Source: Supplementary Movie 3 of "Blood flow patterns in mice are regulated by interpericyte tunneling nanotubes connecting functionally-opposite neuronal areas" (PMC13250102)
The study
The authors image the retina of living, anaesthetised adult mice by two-photon laser scanning microscopy (TPLSM) through the sclera. They study pericytes, cells on the capillary wall, and interpericyte tunneling nanotubes (IPTNTs), tubes about 500 nm wide that link pericytes on separate capillaries, and ask what part these play in how blood is distributed between capillaries.

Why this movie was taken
The text cites it with the set-up for viewing capillaries of the superficial plexus, the retinal layer where the ganglion cells lie, in light-flash experiments. Red is lectin (TRITC-lectin injected into the eye), which labels the basement membrane of vessels and IPTNTs; blood plasma is not labelled in this view. One panel. Scale bar 20 µm. A label reads 35 sec in the last frame; the first frame has no clock. White arrowheads appear in the last frame; no label says what they mark. The mouse strain, the frame interval, whether the focus moves and whether a flash is given here are not stated.

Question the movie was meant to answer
What can be seen of the vessels and any fine processes between them in the living superficial plexus, and does their appearance change during the recording?

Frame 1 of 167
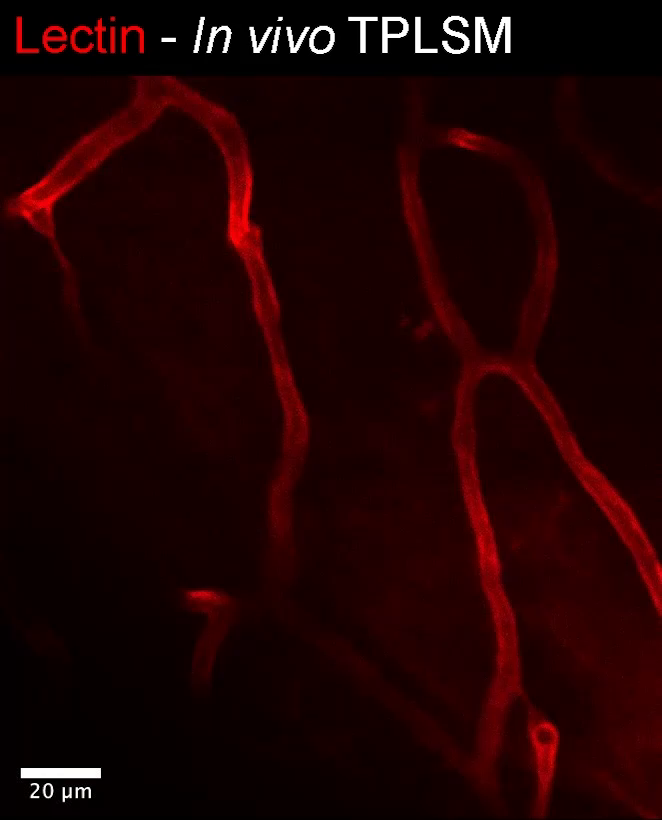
The superficial plexus is the capillary bed that feeds the ganglion cell layer, and here lectin marks the basement membrane that endothelial cells and pericytes share. Because plasma is unlabelled, the capillaries appear as paired bright walls around a dimmer lumen. They are about 4.5–7.5 µm across their outer walls, so red cells would have to pass nearly in single file. One capillary turned along the optical axis shows its wall as a closed ring, and others fade as they leave the focal plane.

Pericytes are known from other work to adjust capillary calibre, and IPTNTs to link pericytes on separate capillaries, with opposite diameter changes in the two vessels after light (reviewed in PMC12321763). The study asks how this coupling distributes blood. Lectin cannot show pericyte activity or flow directly, only the tubes and walls.

At the start most of the network is continuous, with open branch points, but the top of the capillary loop closes only through a faint link with no visible lumen. A thin process tapers from the junction on the far left and fades into the tissue, and a short strand joins a capillary to the ring-shaped one. Either could be an IPTNT, but also a regressed capillary's empty basement membrane sleeve or a vessel leaving focus. No fine bridge is evident between the two central capillaries, where only faint specks lie beside one wall.

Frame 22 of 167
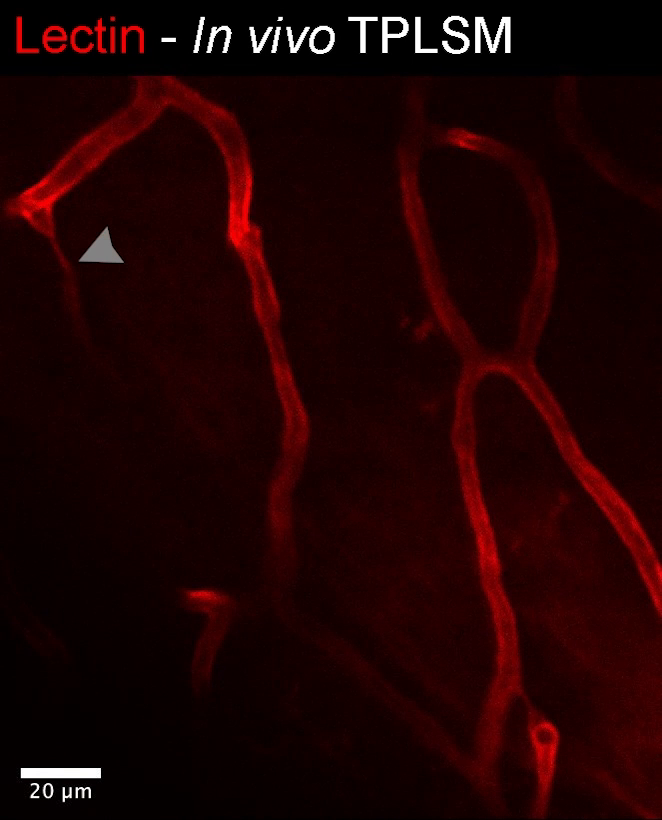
The capillaries and the fine process did not visibly change; the same view is held from the start, so it says nothing yet about pericytes constricting or relaxing, or about how stable the process is.

The authors' arrowhead now singles out the process at the far-left junction. That favours an IPTNT among the earlier candidates but does not prove it. The process leaves a small triangular, lectin-outlined base on the capillary wall, which could be a pericyte soma ensheathed in basement membrane or the stub of a regressed branch. Triangular somata at the foot of intercapillary bridges are known from other work (PMC12321763). It then thins abruptly to an apparent width of about 2 µm and broadens to 3–4 µm before fading. A 500 nm tube would look broader than it is through optical blur, but the thicker stretch keeps an empty sleeve possible.

Its faint course can be followed for about 40 µm from the base, and the clearer view of that far part comes from image compression easing after the first few frames, not from growth. Its far end, and so any partner capillary, remains unseen.

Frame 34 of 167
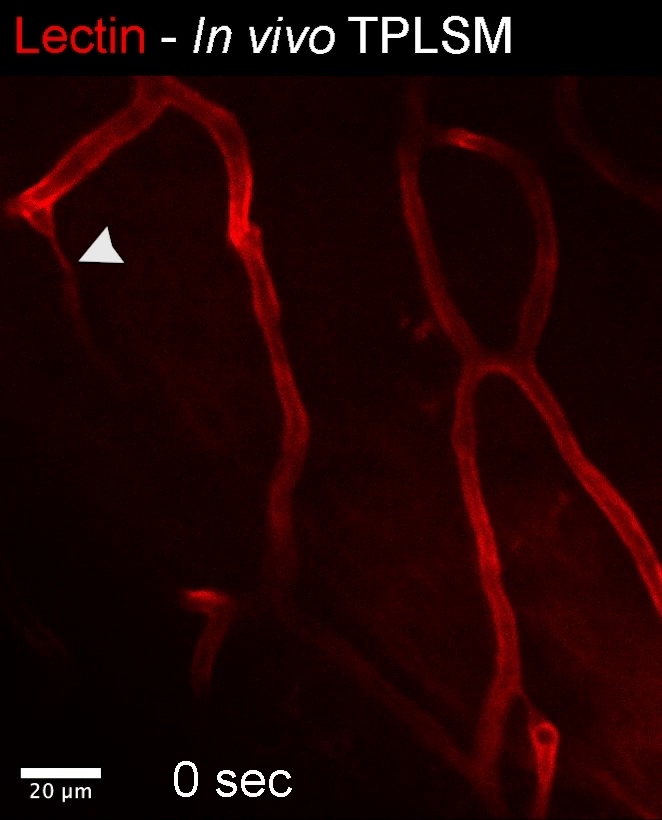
The capillaries and the marked process did not visibly change, and the movie's clock, which has now appeared, reads 0 sec throughout its display. This is the starting state of the recording, shown as one held image, rather than evidence that pericytes kept the vessels at constant calibre.

As a baseline, the process leaves its lectin-outlined triangular base, narrows, and fades into the tissue with no partner capillary visible. The nearby capillaries keep clear paired walls, so later narrowing, widening or displacement of the process could be judged against them. An IPTNT remains the authors' likely meaning for the arrowhead, but lectin alone still cannot exclude an empty basement membrane sleeve.

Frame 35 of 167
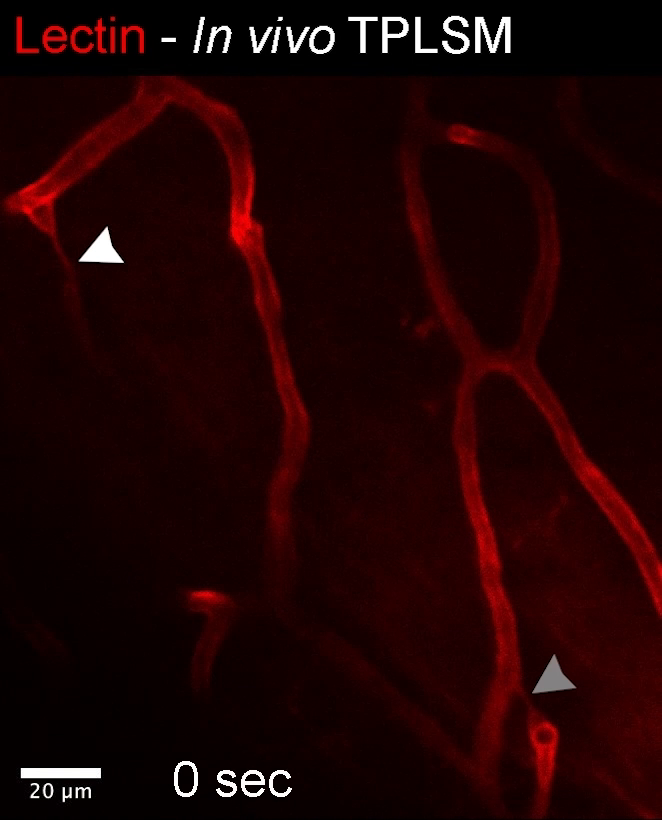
The second candidate bridge, the short strand between the central capillary and the vessel that turns along the optical axis, is now being singled out by a new arrowhead. Unlike the far-left process, this strand shows both ends: it leaves one capillary wall at a narrow, tapered base, runs as a thin neck for about 5 µm, and then widens into a faint triangular cone on the ring-shaped wall, roughly 10 µm from its start. That is the geometry expected of an IPTNT, which could let pericytes on the two vessels coordinate their tone. The strand and cone were already there, so nothing has grown. The cone resembles the triangular base of the far-left process and could be an ensheathed pericyte soma, though lectin does not identify the cell and an empty basement membrane sleeve remains possible.

A second, slightly dimmer view has replaced the first while the clock still reads 0 sec. Walls shift by up to about 0.7 µm, most at the far-left junction and the loop and hardly at all along the central capillary. This looks like small tissue or focus movement, since no capillary clearly narrows or widens.

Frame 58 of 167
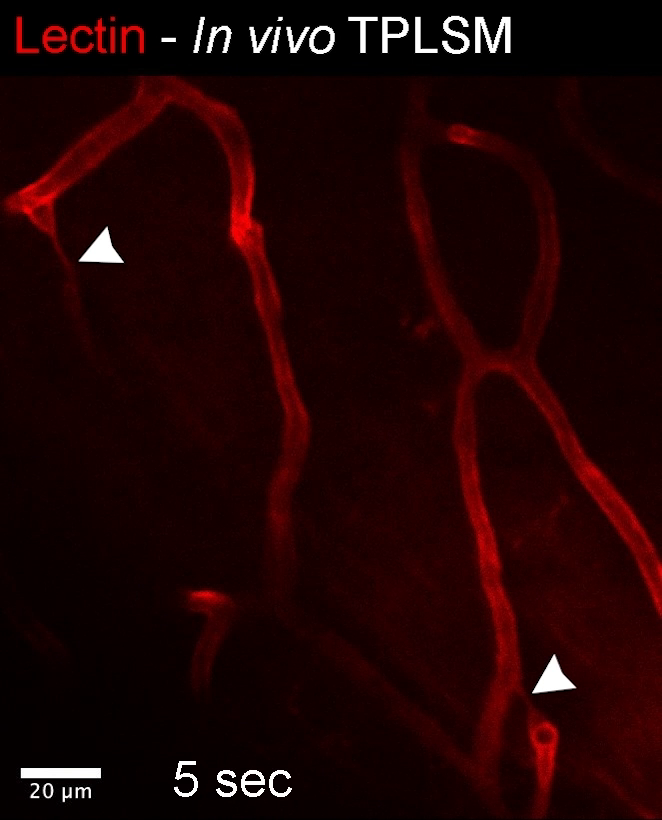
The capillary bed and both marked processes did not visibly change as the clock moved from 0 to 5 sec. The view is the one that appeared with the second arrowhead, held without even the small jitter of living tissue, so the clock advances over a single image. It therefore cannot show whether pericytes kept their tone during these seconds or whether either bridge was stable. Flow could not be read in any case, because plasma is unlabelled and red cells cannot be followed, and no flash is indicated.

The held view still records anatomy. The short strand is attached to both capillary walls, and the far-left process keeps its base and taper. In other live retinal imaging, lectin-labelled IPTNTs stayed unchanged for up to 60 minutes (PMC8851476), so stillness would be expected here, but an empty sleeve would be equally still and this stretch does not test either.

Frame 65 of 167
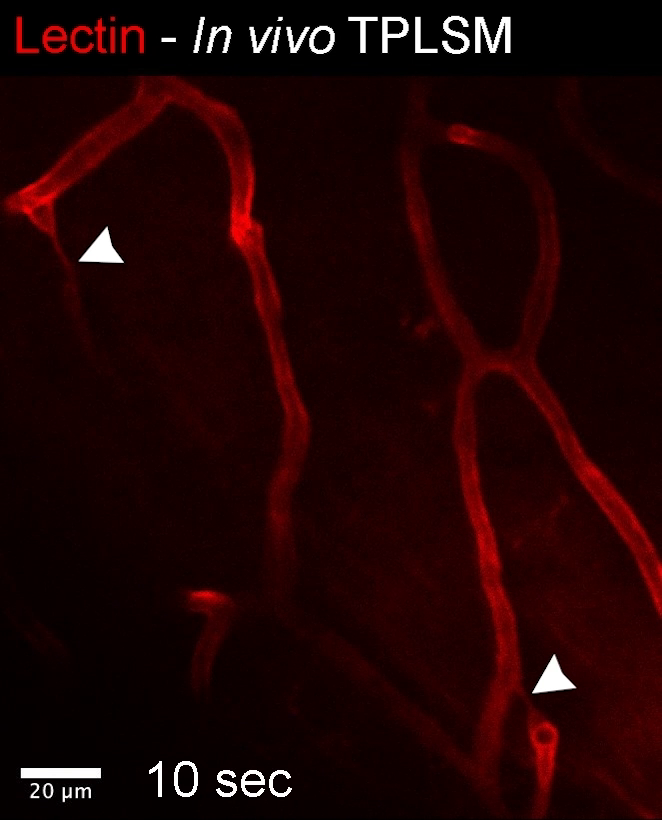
The capillary bed and both marked processes did not visibly change. This is still the same held view, and the clock, which advances in 5-second jumps, has only just passed to 10 sec, so nothing new is learned about pericyte tone or bridge stability.

The steady view does help separate bridges from ordinary vessels. The long capillary between the marked processes dims as it leaves the focal plane, then probably continues as the broad, faint vessel running obliquely toward the capillary that carries the short strand. That vessel is capillary-width, about 5 µm, so its dimness fits lying out of focus rather than being a thin tube. These neighbours may therefore share blood directly through a capillary, whereas an IPTNT would link pericytes without carrying blood.

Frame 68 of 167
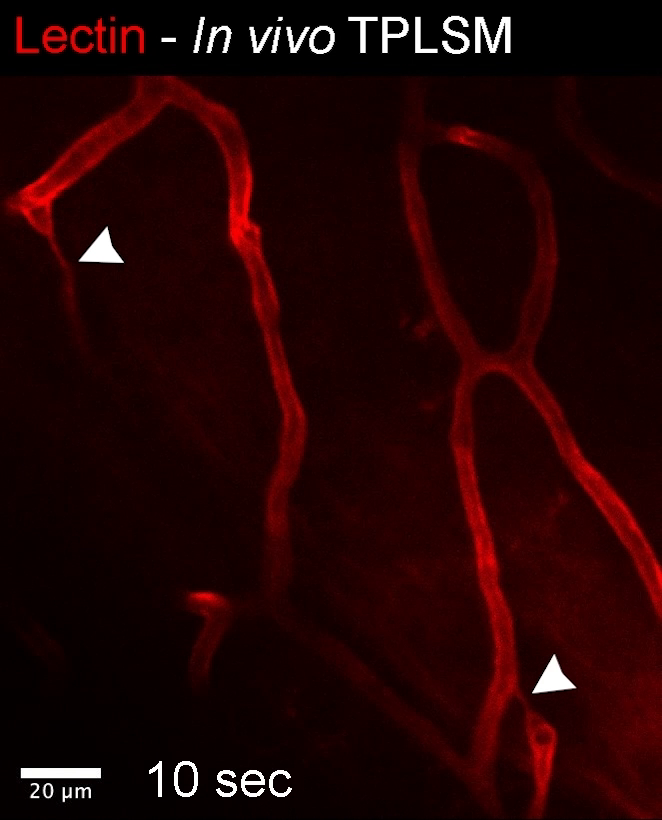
The focal plane has moved slightly relative to the retina, changing which structures are sharp; the vessels themselves are not remodelling. Walls shift by up to about 0.8 µm and dim vessels brighten together in a single step, within one 10 sec clock reading, while the central capillary keeps its width of about 4.5 µm, so pericyte contraction is not needed to explain the change. Drift or refocusing would do this, and the direction in depth cannot be told.

The new plane shows the short strand's anatomy better. The cone between its thin neck and the ring-shaped vessel now has a sharper lectin outline, closely resembling the triangular base of the far-left process. Both could be pericyte somata within basement membrane, the expected origin of an IPTNT, which in other work runs from a soma to a distal pericyte process on the next capillary (PMC8851476). A regressed branch's stub would look similar without a pericyte marker.

The long capillary meets the oblique vessel more clearly, strengthening the case for an ordinary capillary link, and a faint connection to the hooked vessel suggests a branch point lying partly out of focus.

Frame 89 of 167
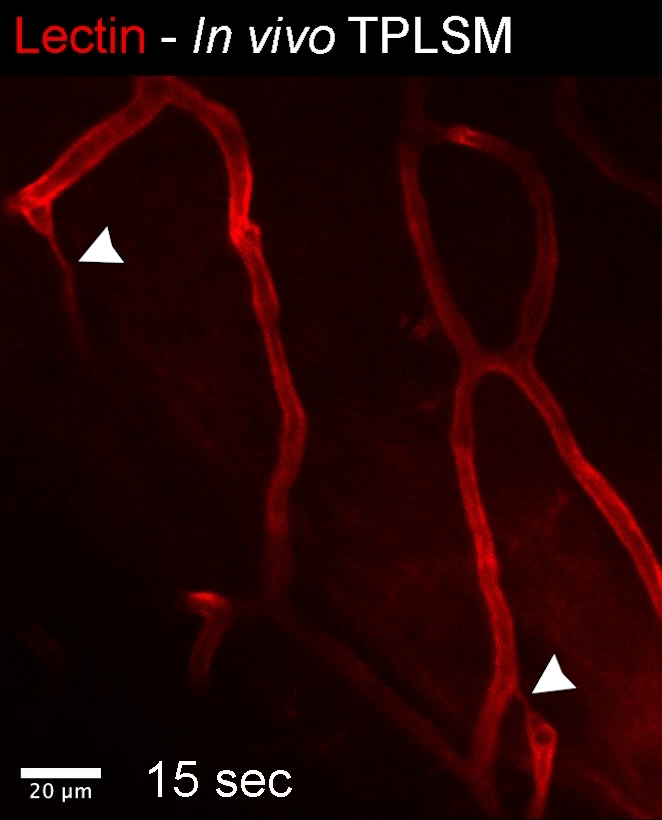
The capillary bed and both candidate bridges did not visibly change as the clock moved from 10 to 15 sec. The view is again a held image, the one that appeared at the last small step, so unchanged lectin walls do not tell whether pericytes contracted or relaxed in these seconds. Lectin cannot report flow or pericyte calcium either.

The held view keeps the anatomy clear: the short strand spans from the central capillary to its cone on the ring-shaped vessel, and the far-left process keeps its base and taper. That neither adds to the evidence for established structures nor separates an IPTNT from an empty basement membrane sleeve. The absence of any to-and-fro movement is likewise a property of the held image, so it cannot distinguish pulse or breathing from slow drift as the cause of the earlier step.

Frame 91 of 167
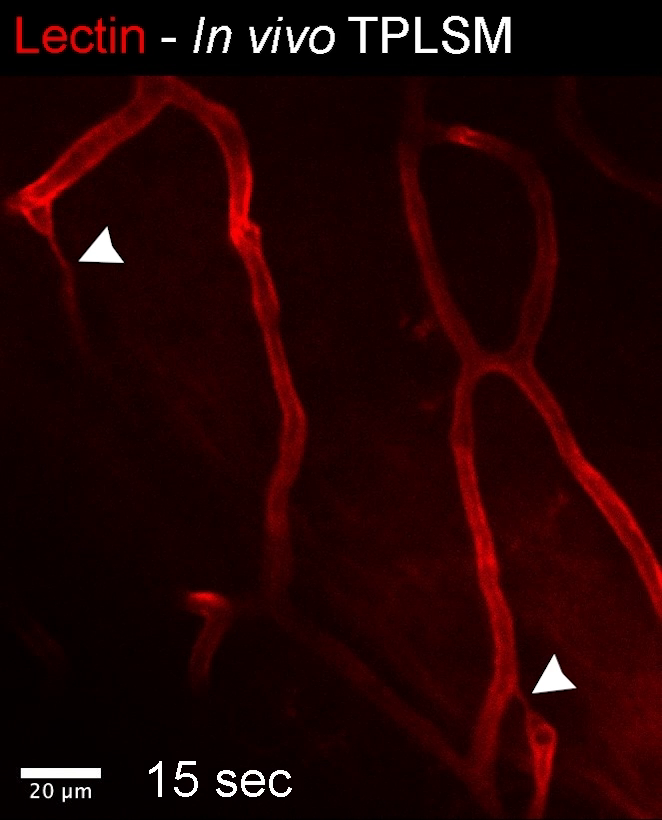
The capillary bed and both candidate bridges did not visibly change, and the clock still reads 15 sec. At the pace implied by the clock so far, this interval is about half a second, and it falls inside the same held image, so it offers no test of pericyte contraction or of bridge stability.

The lectin-lined wall of the central capillary keeps its spacing down to the base of the short strand, and the strand still reaches its cone at the ring-shaped vessel. The slight brightness differences along that capillary come from image compression and do not report a change in pericytes or basement membrane. The far-left process also keeps its base and taper, with its distant end still unseen. Whether either is an IPTNT or an empty sleeve remains open.

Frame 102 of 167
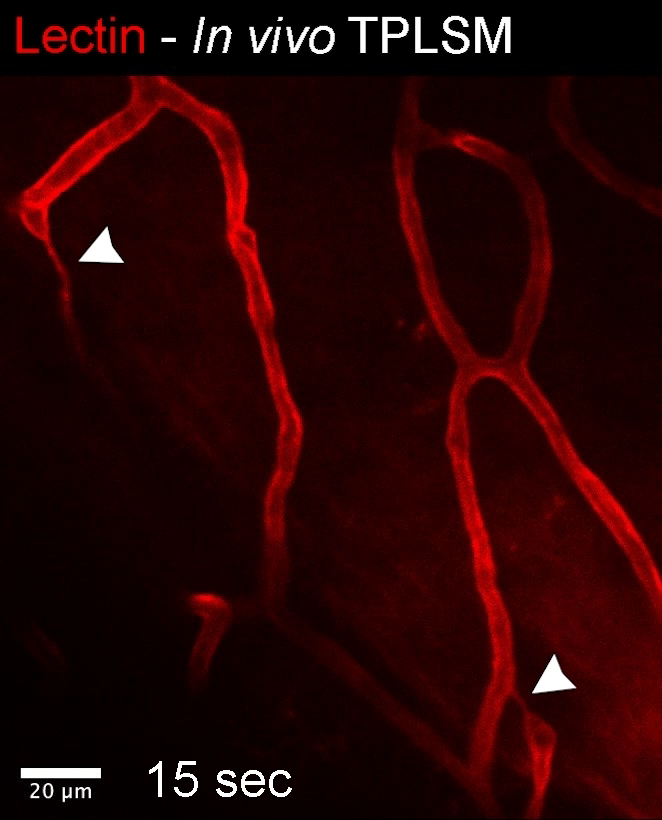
The retina shifts relative to the focal plane while the clock still reads 15 sec, and the capillaries do not clearly change tone. The lectin walls sharpen and brighten, and they move unevenly, by about 1.5 µm or more at the long capillary and the loop but only about 0.3 µm at the hooked vessel, as expected when sloping vessels are cut at a new level. The loop's inner limb looks about 0.3 µm slimmer, which sharper focus explains better than pericytes constricting it; the central capillary keeps its width.

The new plane shows the far-left process more sharply. It leaves its triangular base as a thin strand and carries a small bead. The stretch beside the bead now looks only about 2 µm wide, so the earlier argument for an empty sleeve weakens. Its distal course is better contrasted but fades about 40 µm from the base, as before, with no partner reached.

On the long capillary, a side bulge shows more clearly as a small lectin-outlined pocket, as expected of an ensheathed pericyte soma. The short strand's cone is sharper while the ring's near rim dims, though its dark centre persists, so a vessel turning along the optical axis still fits. At the top of the loop, the inner limb now shows a similar triangular base narrowing toward the outer limb.

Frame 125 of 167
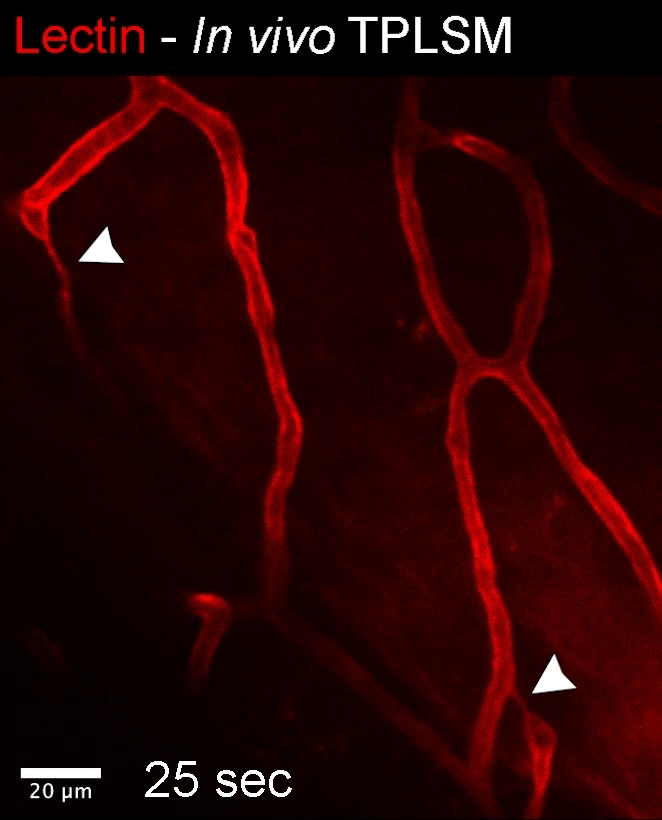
The capillary bed and both candidate bridges did not visibly change as the clock moved from 15 to 25 sec. The lectin-lined walls, the short strand with its cone, and the far-left process with its bead and faint distal course all stay exactly in place, and no flash is marked.

This stillness is not evidence of resting tone. Living tissue jitters with pulse and breathing, yet even the faint specks and weak background are fixed here. So far the recording consists of four separate views, each held for 33 or 34 frames, about 8 seconds at the clock's pace, and the changes of view do not coincide with the clock's 5-second jumps. Only comparisons between views are independent. Across them the same capillaries and both strands persist, and the central capillary's width agrees within about 0.1 µm, which argues against transient protrusions or a large calibre change there but does not separate an IPTNT from an empty sleeve.

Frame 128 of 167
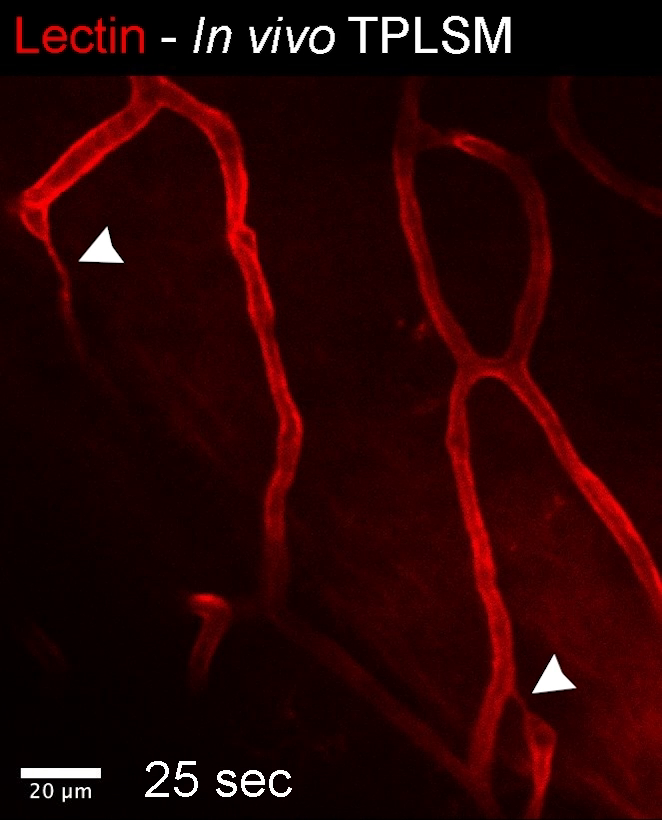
The capillaries and both marked bridges did not visibly change, and the clock still reads 25 sec. The long capillary keeps its lectin-lined walls, its bend and its fading course toward the branch point. This is the same held image, so the stillness says nothing new about pericyte tone.

The far-left process can be followed past its bead, but its partner is uncertain. A faint line heading toward the long capillary lies beside the process rather than on its course, and is one of several weak, roughly parallel streaks, with similar ones in the tissue on the other side of that capillary. A tube linking two pericytes should be a single course ending on a vessel wall, whereas parallel streaks may be background along nerve-fibre bundles or glial processes. Of the two marked processes, only the short strand is therefore seen to reach a second vessel.

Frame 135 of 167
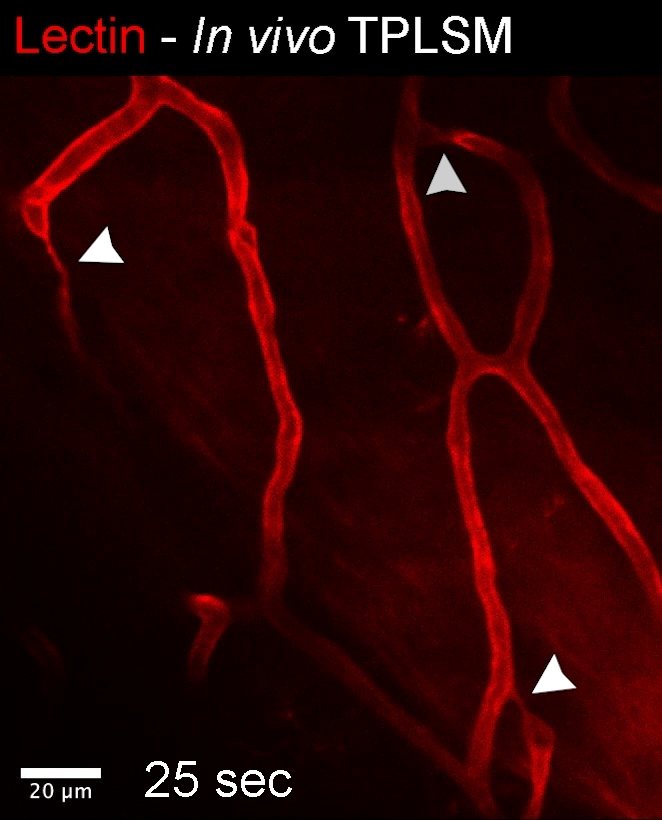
The capillaries keep their layout and show no clear change of tone, but the authors now single out a third candidate bridge, at the top of the capillary loop. There the inner limb carries a triangular, lectin-outlined base that tapers over about 5 µm into a narrow neck, apparently 2.5–3 µm wide, and the neck meets the bright, tapered tip of the outer limb. The triangular base repeats the shape seen on the other two candidates, so the link could be an IPTNT leaving an ensheathed pericyte soma. No lumen is visible through it, but a capillary turning out of the plane, or one that has regressed to a thin sleeve, could look much the same.

A small focus or tissue shift, under 1 µm, follows the still stretch, with the clock still at 25 sec. The far-left process's base keeps the closed, lectin-lined outline it had before, which fits an ensheathed pericyte soma. The faint distal course of that process is slightly clearer, so the long capillary remains a possible partner, though no attachment is resolved. The two earlier strands persist across this shift, which supports established structures.

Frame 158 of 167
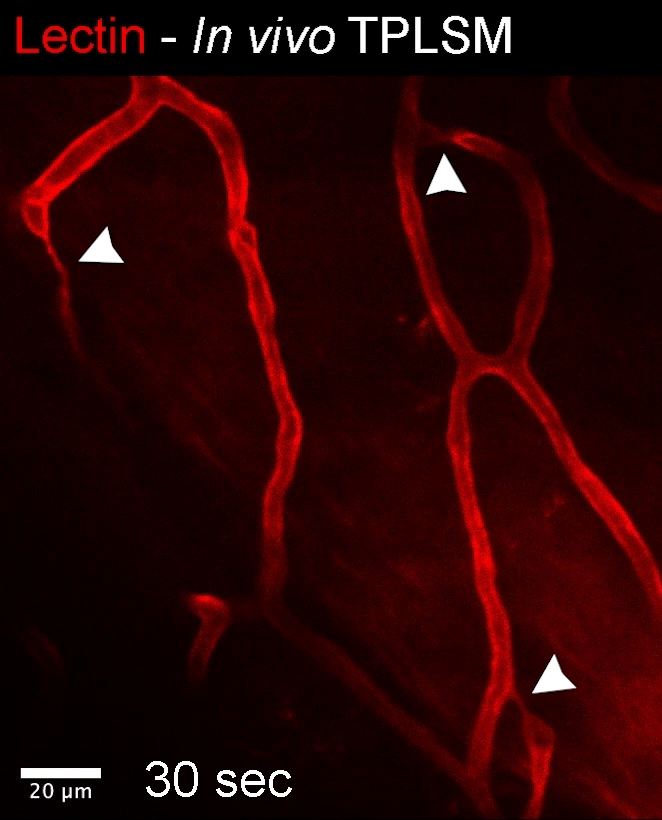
The capillary bed and all three candidate bridges did not visibly change as the clock moved from 25 to 30 sec. The loop's lectin-lined walls, the junction below it and even the faint specks beside it stay in place, so this is another held image and says nothing new about pericyte tone or bridge stability.

The loop's anatomy does bear on what the third bridge could be. Its outer limb is capillary-width and opens into the junction below, but at the top it tapers to a bright tip about 8–9 µm from the inner limb, with only the triangular base and its thin neck between. If that neck carries no blood, as expected of an IPTNT, and is the only connection there, the limb would be a dead end with no through-flow. Either the limb has another outlet above or below this plane, perhaps turning along the optical axis at its bright tip, or the link is a capillary leaving focus. Unlabelled plasma leaves this undecided.

